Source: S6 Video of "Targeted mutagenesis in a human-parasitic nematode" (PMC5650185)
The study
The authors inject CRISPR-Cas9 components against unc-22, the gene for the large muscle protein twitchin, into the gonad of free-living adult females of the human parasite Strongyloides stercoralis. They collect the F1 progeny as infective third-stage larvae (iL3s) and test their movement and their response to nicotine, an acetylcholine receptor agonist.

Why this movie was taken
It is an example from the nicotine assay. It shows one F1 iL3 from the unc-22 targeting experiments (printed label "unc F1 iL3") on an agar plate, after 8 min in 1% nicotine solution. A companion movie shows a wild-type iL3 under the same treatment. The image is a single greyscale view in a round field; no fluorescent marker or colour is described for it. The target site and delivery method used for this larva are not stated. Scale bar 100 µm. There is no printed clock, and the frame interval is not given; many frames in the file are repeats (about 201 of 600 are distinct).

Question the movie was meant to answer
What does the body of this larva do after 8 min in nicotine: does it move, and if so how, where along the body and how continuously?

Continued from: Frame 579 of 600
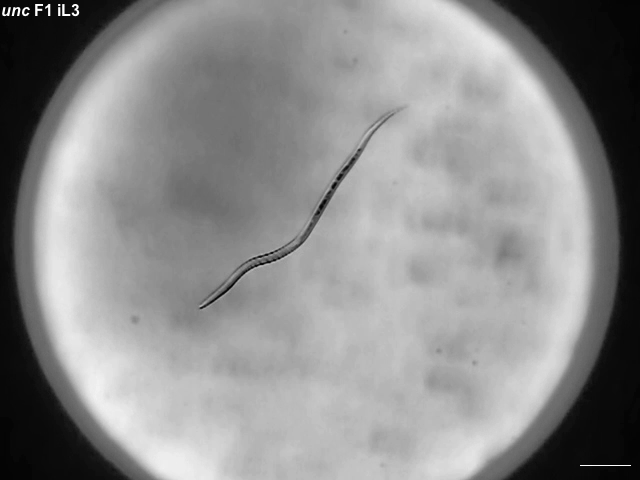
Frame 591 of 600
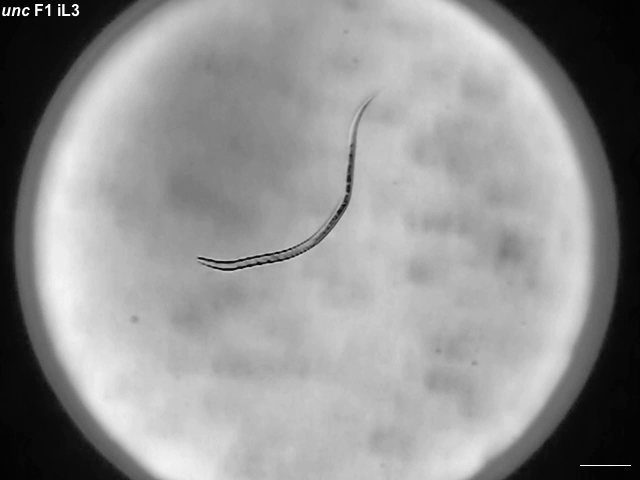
The larva's muscle makes another strong switch of sides, relaxes part of the body, then pulls the same way again. The head first hooked to one side along the pharynx, swinging about 60 µm. Head and tail then swung roughly 130-150 µm toward the other side, folding the body into a broad C centred on the intestine. The front half next straightened, leaving the bend only around the rear granules, before the C re-formed farther forward at the front of the intestine. This time the tail stayed nearly in place and recurved the opposite way.

The bend's retreat into the rear intestine followed by its return in front is most simply read as anterior muscle letting go and contracting again, while the rear held. A passing wave in either direction would need the bend to reverse course within two poses. The granules moved only about 25-35 µm, so force became mostly recoil, not travel. Both the C to this side and the release before it show that nicotine has still not produced paralysis.

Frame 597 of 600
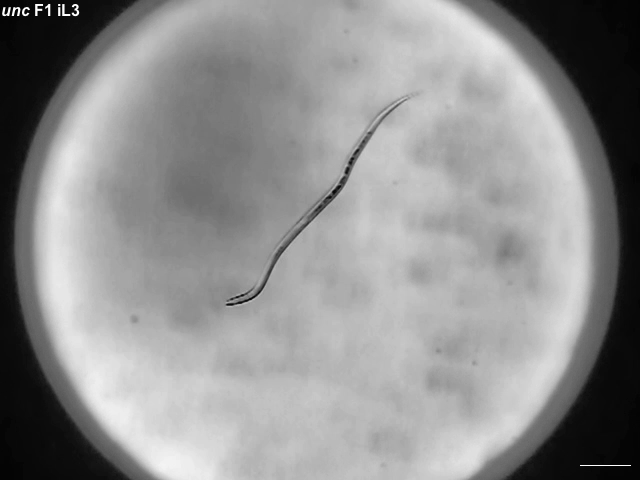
The larva's muscle first strengthens the existing pull near the head, then relaxes most of the body. The head end hooked sharply to the inside of the C, while the tail lost its opposite curl. The C then nearly straightened, swinging head and tail each roughly 115-120 µm outward. This left shallow alternating bends: a short head hook, an opposite bend along the pharynx, a trace of the original side at the rear granules and a recurved tail.

The tighter head hook is probably fresh contraction of anterior muscle added to the C, because the bend farther back persisted while it formed. The final step is mainly unbending. The granules moved about 35 µm the opposite way to head and tail, so this is recoil, not travel. The head's hook is now on the side opposite to the one it favoured early in the movie, so that early bias was not fixed.

Near the end of the movie, muscle at both ends still shortens and releases, so nicotine has not paralysed this larva. Large, irregular bends continue without rest, and genotype remains unproven.

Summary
Nematode body-wall muscle bends a pressurised, elastic body, normally by alternating contraction and relaxation of opposite sides under motor-neuron control. Nicotine opens acetylcholine receptors on that muscle, and sustained activation normally leads to paralysis. This larva's muscle stays active throughout. There is no clock, so times are frame numbers.

In frames 1-85 the larva mostly hooks its anterior to one side, with changing opposite bends behind. From frames 85-159 it takes C and S shapes in quick succession, and by frame 159 it forms a near mirror-image C. Between frames 159 and 523 the pharynx and midbody bend strongly both ways, sometimes crossing sides in one pose change (339-342, 381-384, 504-507). From about frame 567 the head bends mostly to the side opposite its early hook. The tail keeps one side of curl in nearly every image and changes only its depth.

Most strokes produce recoil. Even so, the granules end about 220 µm from their start, the body's centre has moved roughly 145 µm and its axis has turned by about 50-55°, so "almost no travel" describes single intervals, not the whole movie.

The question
After 8 min in nicotine, this larva moves vigorously and is not paralysed. In the companion movie, a wild-type larva under the same treatment lies in a tight coil and keeps that shape. Here bending involves head, pharynx, midbody and tail. Head swings are largest, typically about 80 µm and up to almost 200 µm between distinct images.

The movement is continuous as far as the images show: none of about 200 distinct images repeats the posture before it. Repeated file images do mimic pauses. The bends follow no regular rhythm. Most appear and fade in place, with at most a slight tailward tendency; one short run (153-159) resembles a forward wave. A wild-type larva swimming in water, measured the same way, shows a regular travelling wave. So this is not ordinary swimming or crawling but irregular regional contraction. That fits the twitcher behaviour known for Strongyloides unc-22 disruption, which nicotine exacerbates (PMC6646703); the authors call similar movement in a later-generation unc larva "twitching". Faster local tremor could be missed between images, the unknown frame interval prevents a frequency, and this larva's genotype remains unproven.

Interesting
1. Neighbouring regions change side with little shared order: pharynx, midbody and rear intestine each reverse in roughly half of the pose changes. Muscle lacking normal twitchin control could contract and release by itself under forced receptor activation, or nicotine could scramble motor-neuron output. I am fairly confident of the lack of order and unsure of its cause. High-speed curvature maps with motor neurons silenced, in genotyped mutant and wild-type larvae, would separate these.

2. The anterior bent to one side until about frame 85, then increasingly to both, and finally mostly to the other. Biased motor drive, a body roll or changing receptor sensitivity could explain this. I am fairly sure of the shift and unsure of its cause. Longer recordings from nicotine addition, with dorsal-ventral landmarks, would test it.

3. Strong bends gave little thrust, and the tail almost never reversed its curl while the pharynx and midbody did so constantly. Bends that do not travel would waste force, and poor grip in the fluid could add to this. The regional difference might also reflect a passive tail or mosaic unc-22 loss, which is a guess. Comparing untreated movement on agar and in fluid, then genotyping and staining twitchin along the same larva, would test these.

